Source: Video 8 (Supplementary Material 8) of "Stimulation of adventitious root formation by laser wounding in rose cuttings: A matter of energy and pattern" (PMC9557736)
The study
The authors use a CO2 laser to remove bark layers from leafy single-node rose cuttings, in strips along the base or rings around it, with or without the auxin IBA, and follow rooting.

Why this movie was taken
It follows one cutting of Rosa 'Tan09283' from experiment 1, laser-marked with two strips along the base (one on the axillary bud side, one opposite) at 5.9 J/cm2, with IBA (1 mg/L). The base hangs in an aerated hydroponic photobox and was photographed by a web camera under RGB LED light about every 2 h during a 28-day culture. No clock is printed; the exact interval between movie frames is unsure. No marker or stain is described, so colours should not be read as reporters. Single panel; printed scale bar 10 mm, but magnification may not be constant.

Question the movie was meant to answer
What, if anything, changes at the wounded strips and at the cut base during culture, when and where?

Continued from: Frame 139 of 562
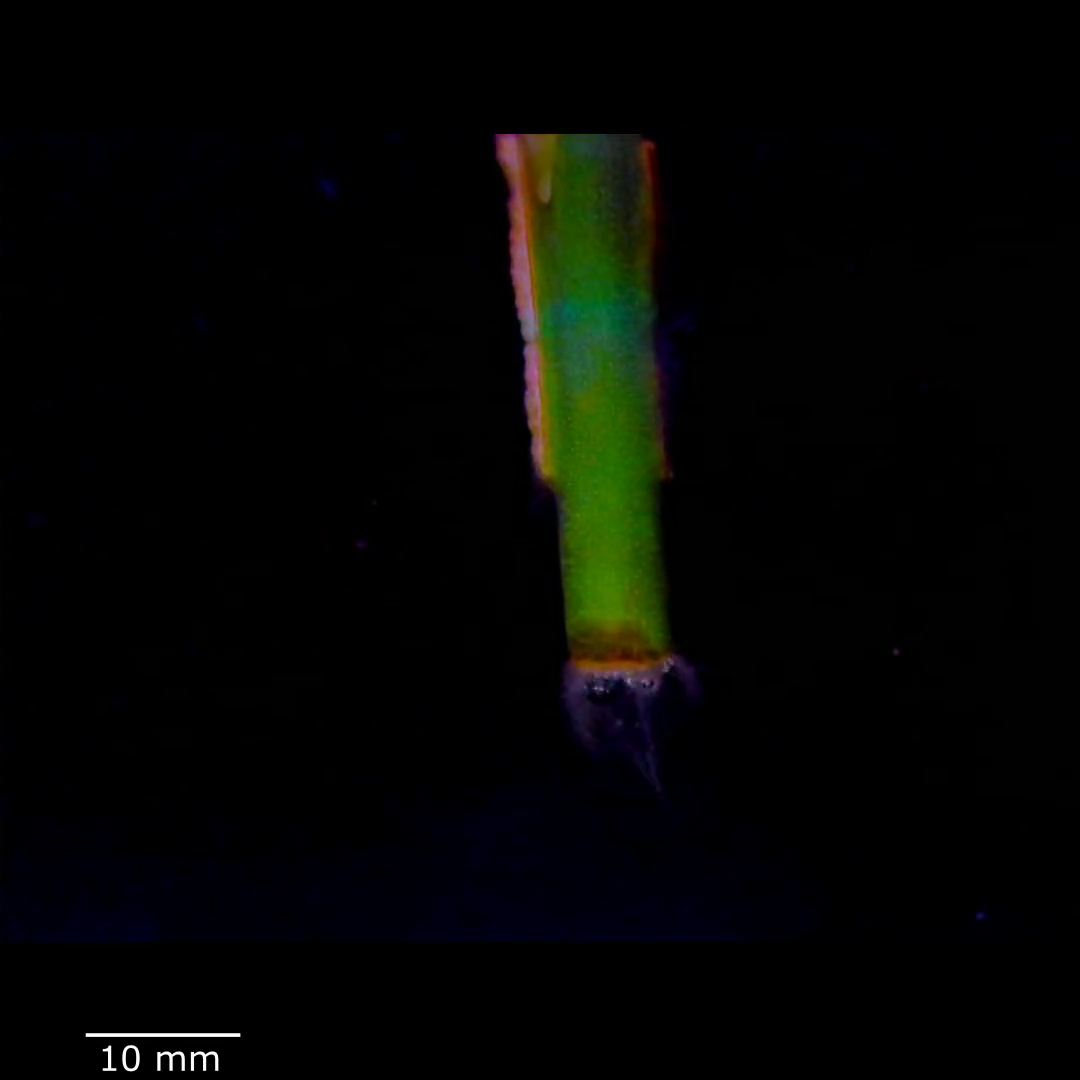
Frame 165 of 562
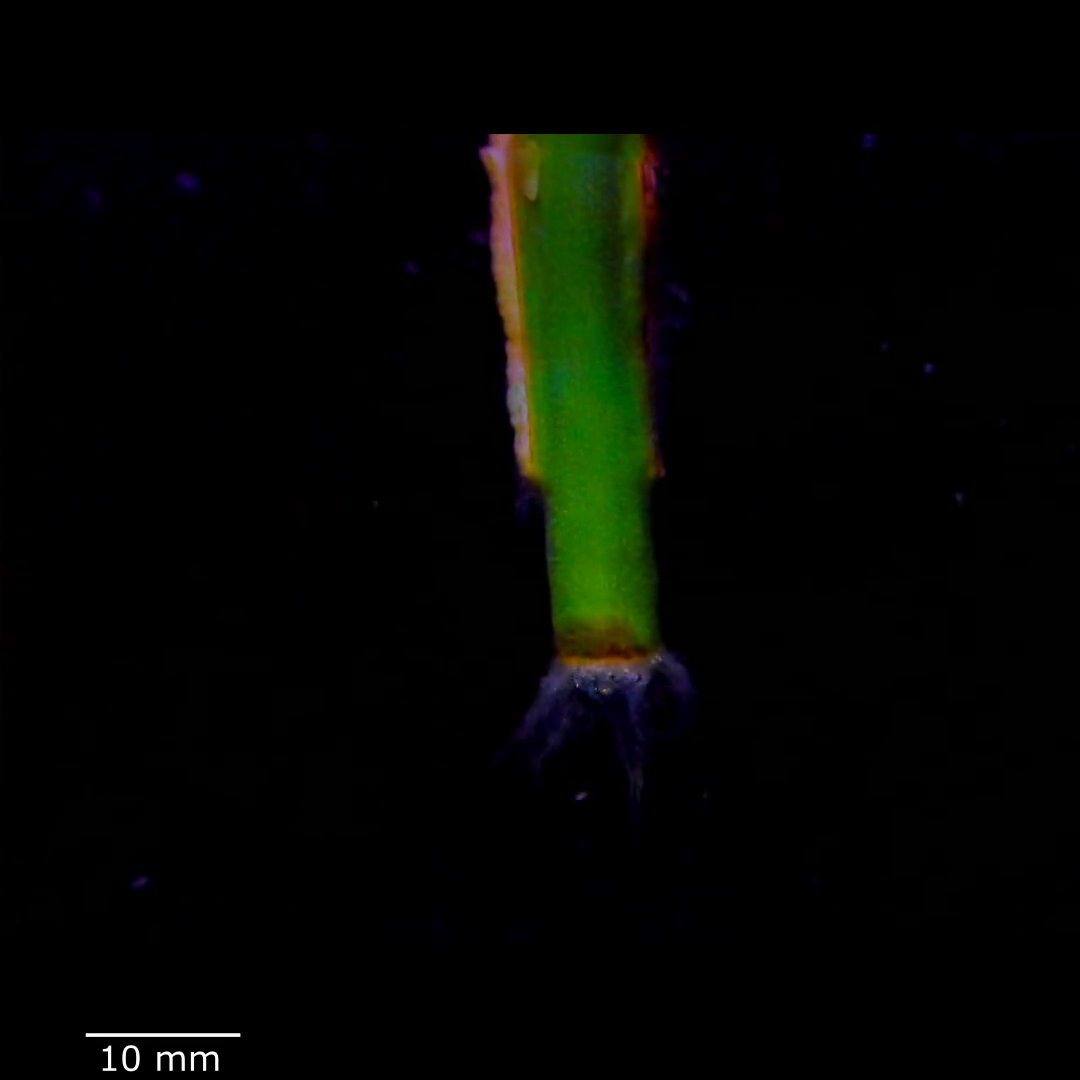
The wounded flanks are probably still adding callus, over what is likely one to two days. The cutting measures wider across the two strips by about half a millimetre. The stem below them widens too, by about 0.3 mm some 5–8 mm above the cut, so a little thickening may be starting under intact bark as well. A shift of the whole stem cannot explain this, and the prickle high on the stem keeps its place relative to the bark edges, so rotation is also unlikely, though changing light limits the precision. The first ridge gains a little bulk and stays scalloped. Near the top of the view, the opposite margin becomes rougher and more lumpy, so callus there may be forming in patches. Neither flank shows a root tip, and primordia, if present, remain internal.

The cut end shows no comparable swelling, and its damaged band stays near 3 mm. The strands beneath it gradually open into separate tufts, still frayed and translucent, which fits microbial slime or filaments better than roots. The layer against the cut face looks denser and paler, but slime could hide any callus there. Faint wisps below the first strip's lower end persist, probably similar film. The fading tinted band mid-stem most likely reflects lighting.

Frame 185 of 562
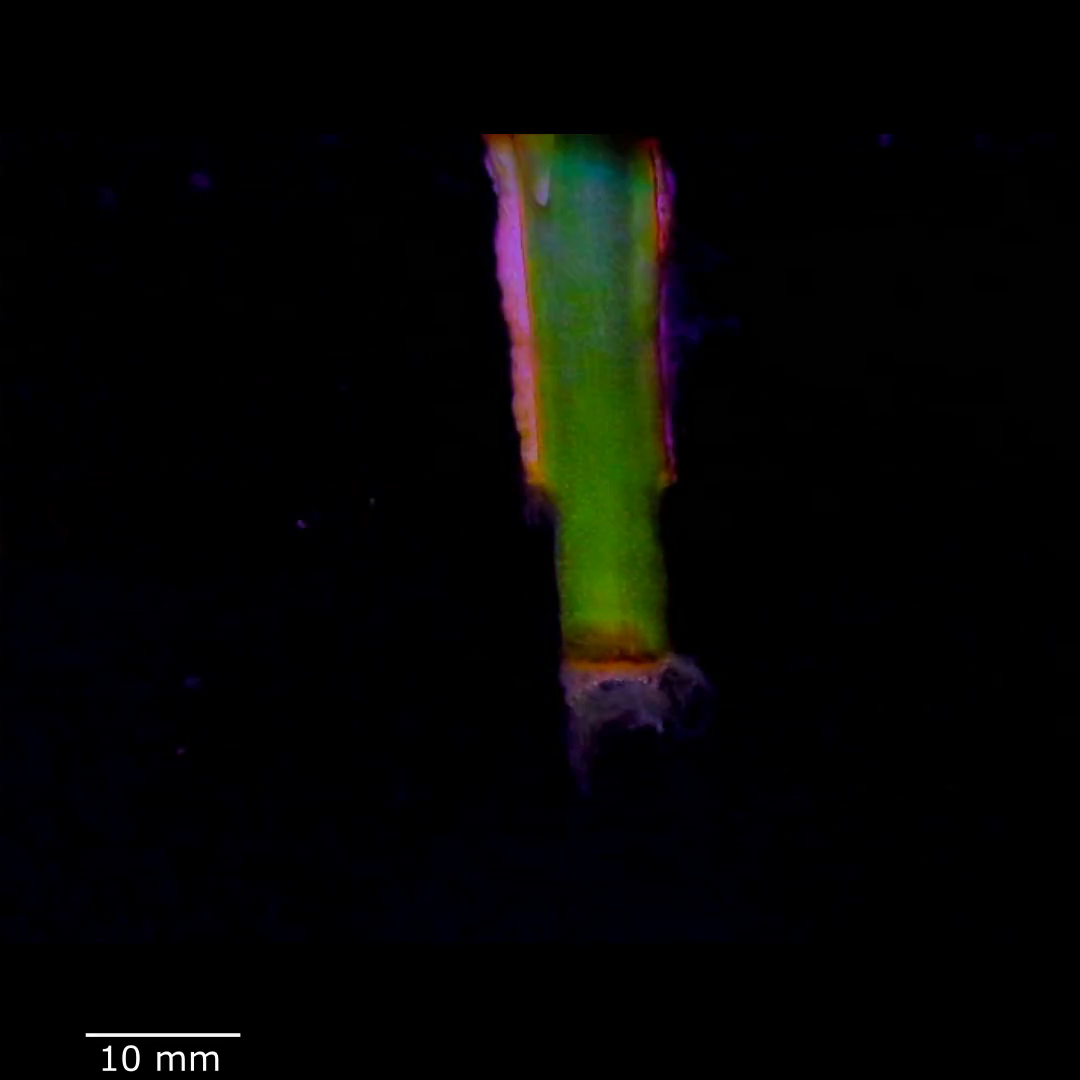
The callus along the two strips is probably still thickening, though slowly, over what is likely one to two days. The cutting becomes slightly wider across the strips' lower ends, by a few tenths of a millimetre, while the bark below keeps its width. The first ridge remains scalloped. The opposite margin now appears as a thin, continuous pale layer down to its step, but much of that clarity comes with an abrupt lighting change in the last frame, so it is not new growth at that speed. No root tip breaks through either flank.

At the cut end, the damaged band stays near 3 mm. The long tufts beneath it swing sideways, then mostly collapse into a shorter, cloudy mass, leaving one hanging wisp. Roots would keep their length and shape, so this further supports loose microbial slime, folding or partly shedding in the aerated solution. Any callus on the cut face remains hidden behind it. Similar wisps persist beside both strips, probably feeding on leaked wound sap.

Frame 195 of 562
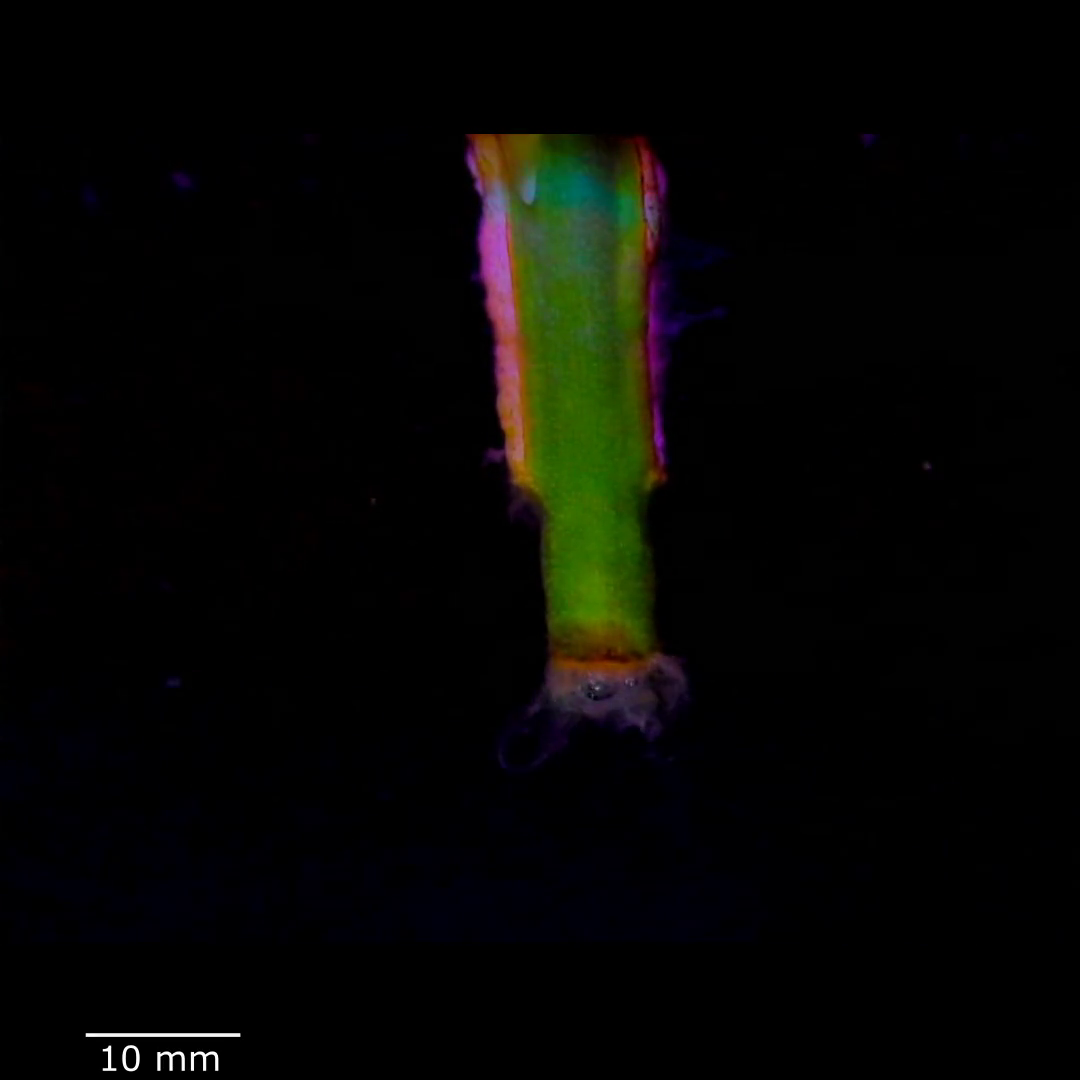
The callus on the two strips probably adds little over this interval, likely less than a day. Both ridges keep their form and lower ends, and any gain in width is within what slight rotation could produce.

The new event is a small, pale, forked tag on the first strip, about 1 mm above its lower end. It is absent at first, appears abruptly within a few hours, then stays in place without clearly lengthening. An emerging root would normally push out as a smooth, solid tip and keep extending, so this is more likely slime caught on the callus surface, though a root breaking through there cannot yet be excluded. Wisps beside the opposite strip also become more distinct, consistent with film feeding on leaked sap.

At the cut end, the damaged band stays near 3 mm. A round bubble appears in the pale layer and persists, and the hanging wisp swings into an open loop. Gas trapped in limp slime explains both better than callus or roots.

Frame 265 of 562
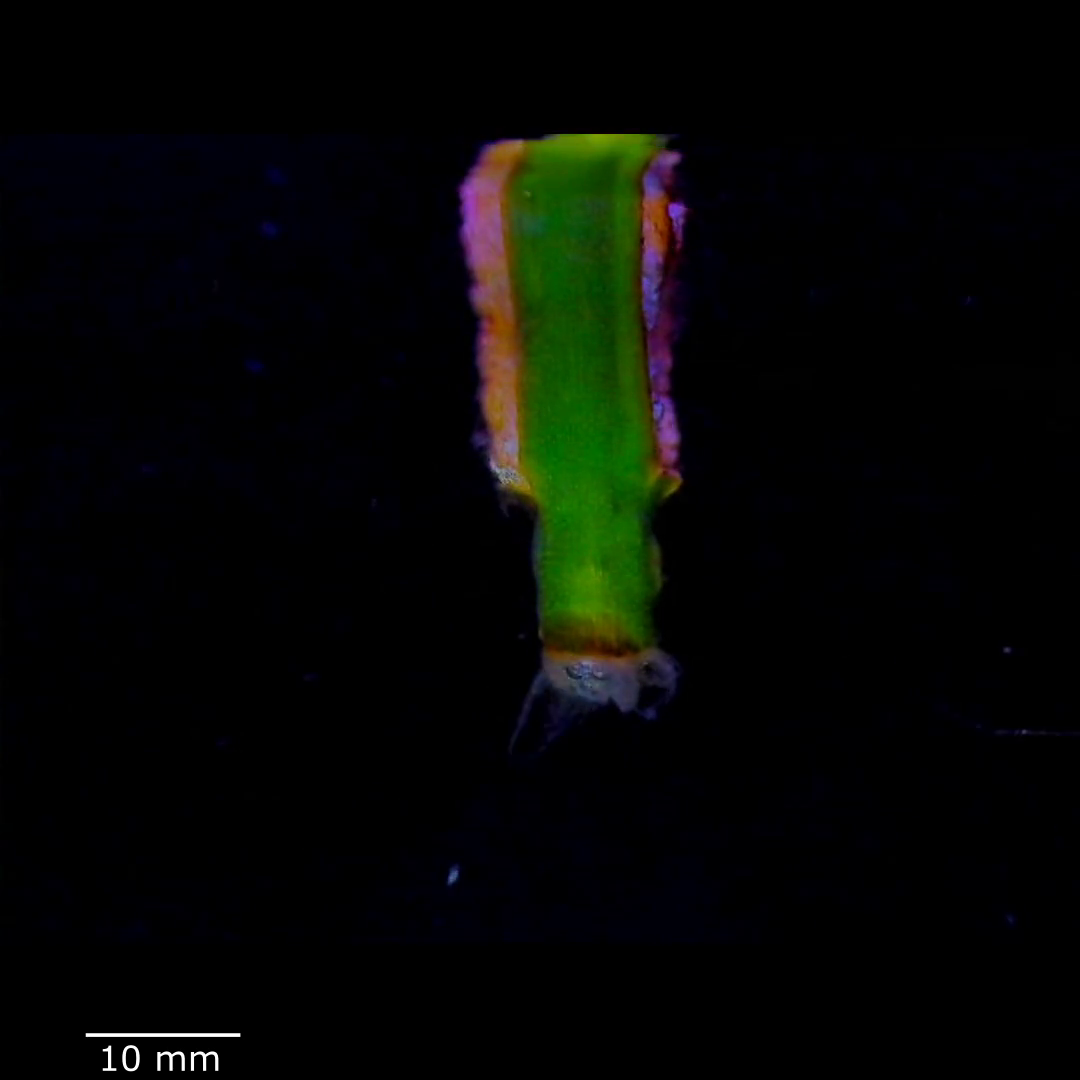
Callus is now clearly bulking up along both strips, over probably about three and a half days. Both ridges gain roughly 1 mm in thickness and become lumpier, while the bark between them keeps its width. Rotation would thin one flank as it widened the other, and the prickle keeps its place on the stem, so growth on both is real. Cells in exposed inner bark or near the cambium are probably dividing and enlarging, spreading the wound lips outward. At the opposite strip's lower end, a lip of bark flares out, probably pushed by tissue beneath. Grainy specks gather at that strip and at the first strip's lower end, and could be bubbles on loose callus.

The stem below the strips is thickening too. Some 6 mm above the cut it widens gradually from about 6.7 to 8.2 mm, partly as a small blister on the opposite flank and a fainter bulge on the first. Near the cut it gains only about half a millimetre. Cells under the bark are probably dividing or enlarging; the blister could also be a swollen lenticel, lifted bark or an internal primordium.

The forked tag never lengthens and becomes less distinct, so it is unlikely to be a root. The damaged band stays about 3 mm, with bubbles and swinging slime beneath, and no root emerges.

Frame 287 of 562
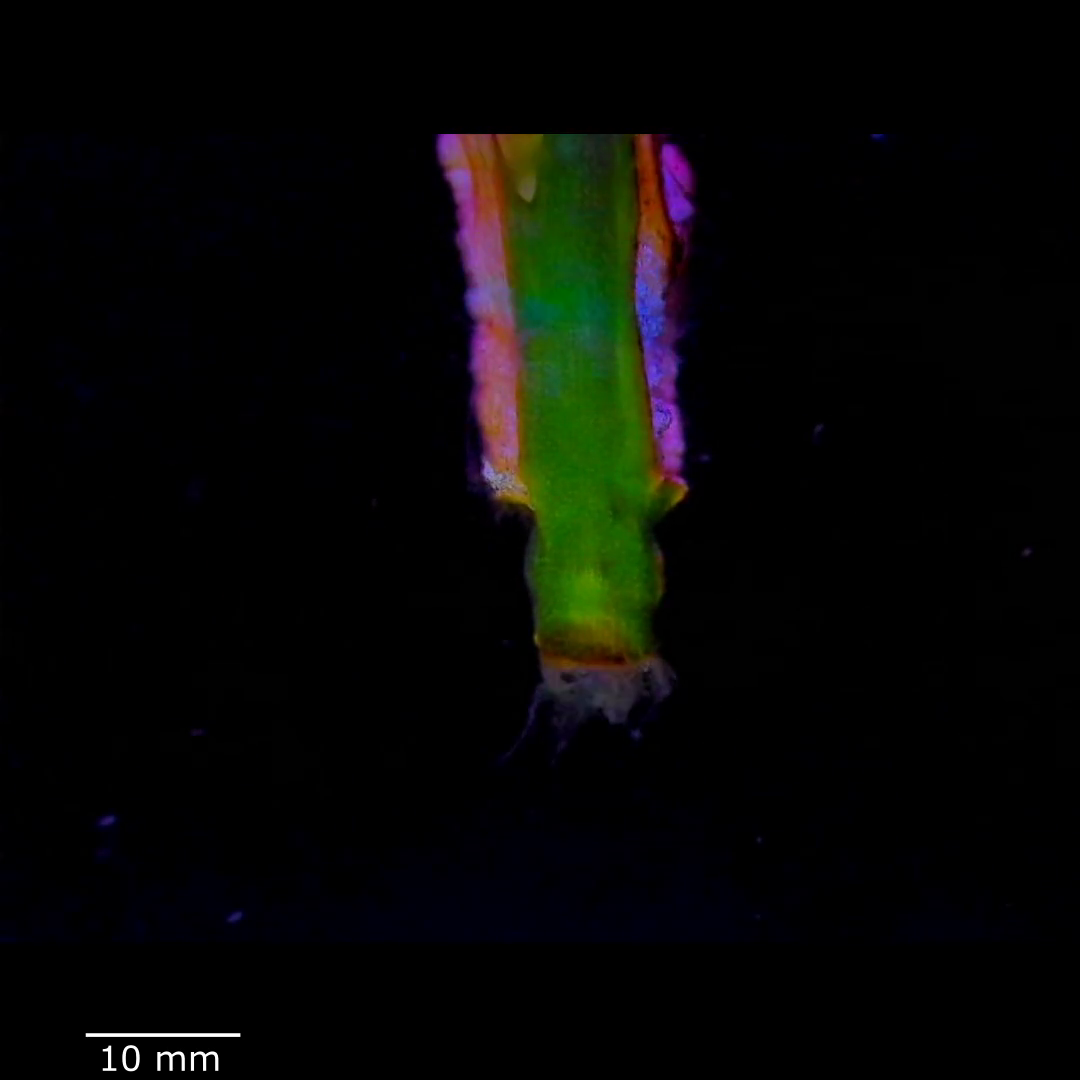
The swelling below the laser strips continues, over probably one to two days. The bulge on the first flank, about 4–9 mm above the cut, and the blister on the opposite flank together widen the stem there by about half a millimetre, while the cut end gains little. Dividing or enlarging cells may be lifting the bark, perhaps favoured by auxin building up above the cut. Internal primordia, swollen lenticels or loosened bark with film over it remain possible.

The callus gains little at the strips' lower ends, but higher up the cutting becomes about 1 mm wider across both strips. Most of this shows on the opposite strip, whose lumpy face spreads into view beside a dark-edged seam. Its bark lip flares only slightly more. A small ring on that strip looks like a trapped bubble.

High on the stem, the pale pointed structure seen since frame 37 returns to view as the waterline moves. Its tip is still about 30 mm above the cut, so it has not lengthened in all that time, which favours a prickle over a stalled root.

The cut end stays unrooted, with its damaged band near 3 mm and slime still swinging below.

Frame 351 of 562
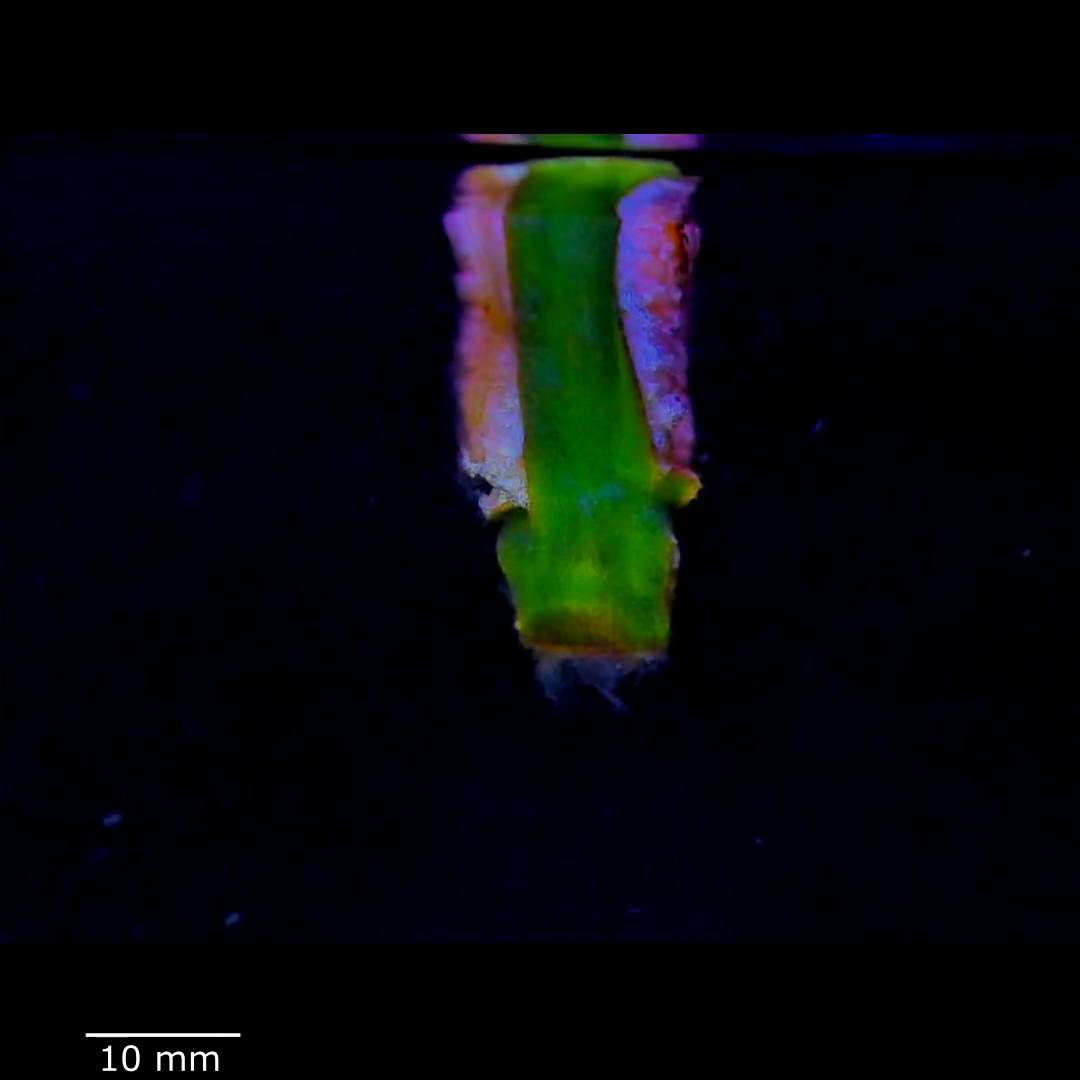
The base of the cutting is now thickening fast from within, over probably three to five days. The stem below the strips gradually widens by nearly 3 mm, first as a shoulder on the first strip's flank and then down to the cut end, which widens from about 7 to 10 mm. The distance from cut to strips does not grow with it, so magnification cannot explain this. The swollen surface stays mostly bark-covered, so dividing and enlarging cells near the cambium or phloem are probably pushing the bark outward, perhaps fed by auxin and sugars accumulating above the cut. Root primordia could be forming inside, but none emerges. The damaged band at the cut still measures about 3 mm.

Both strips also gain callus, about 2 mm in total. The opposite one broadens most into a lumpy face, and higher up the bark beside it narrows by almost 1 mm, as if callus were beginning to spread over its edge. The first strip does not thin, so rotation explains little of this. A dark gap at the first strip's lower end more likely reflects loosened tissue or film than a root.

The waterline falls into view, probably through evaporation and leaf uptake, and hides the pointed structure.

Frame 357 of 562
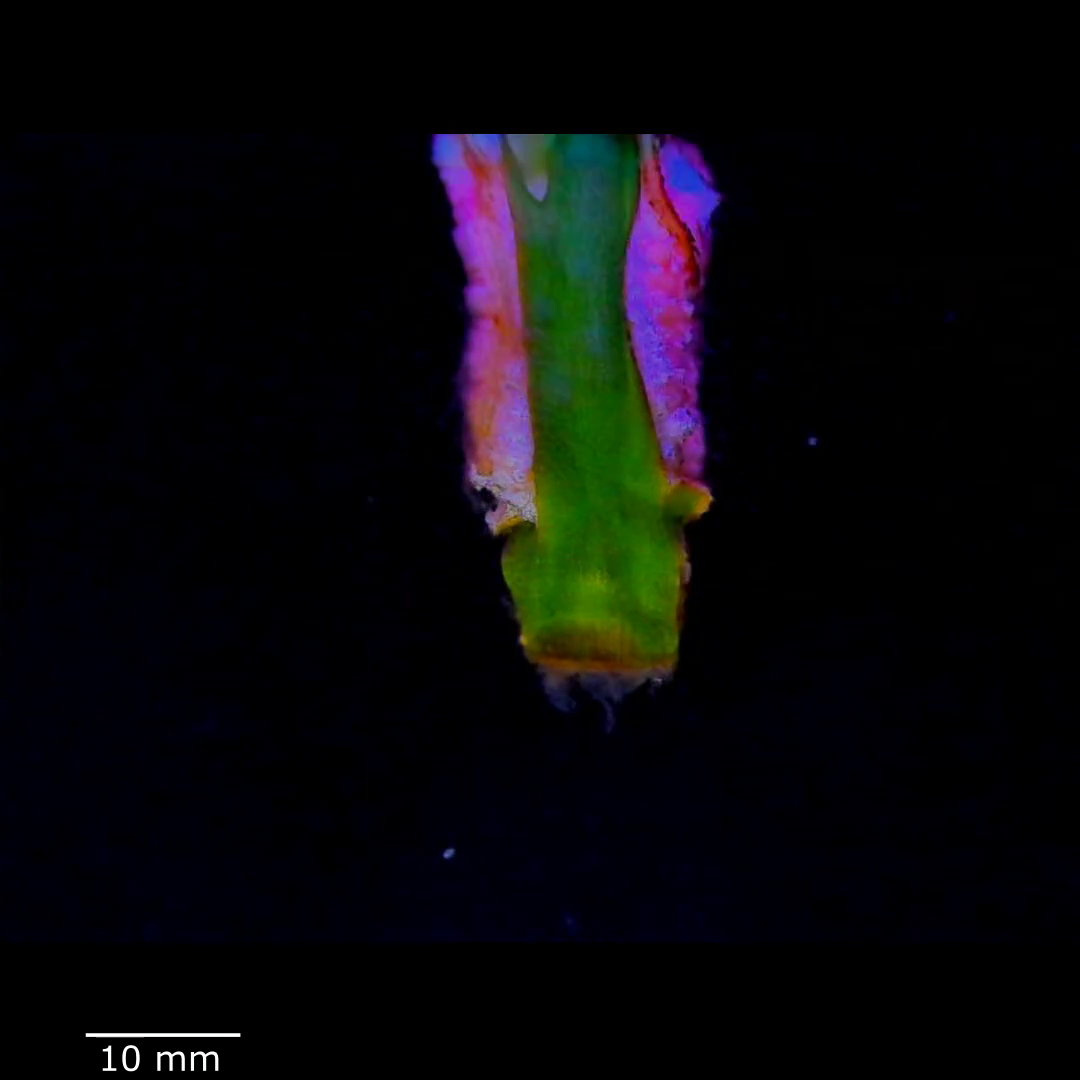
The callus and swollen base add no measurable tissue here, over probably half a day or less. Both strips keep their lumpy outlines and the stem below them stays essentially as wide, so growth is too slow to show on this scale.

The abrupt change in the last frame is in the bath: the waterline disappears upward, the floating specks rearrange and the stem hangs slightly lower. Someone probably topped up or replaced the solution. A pale patch on the bark between the strips disappears at the same step, which suggests loose film or bubbles washed off.

The clearer view again shows the pointed structure high on the stem, still smooth and no longer than before, which favours a downward-pointing prickle over a root. High on the opposite strip, the dark seam between two callus-like lobes, already seen by frame 287, is exposed again. It is probably an oxidised edge of bark now flanked by callus on both sides.

The cut end keeps its damaged band near 3 mm with limp slime below, and no root emerges.

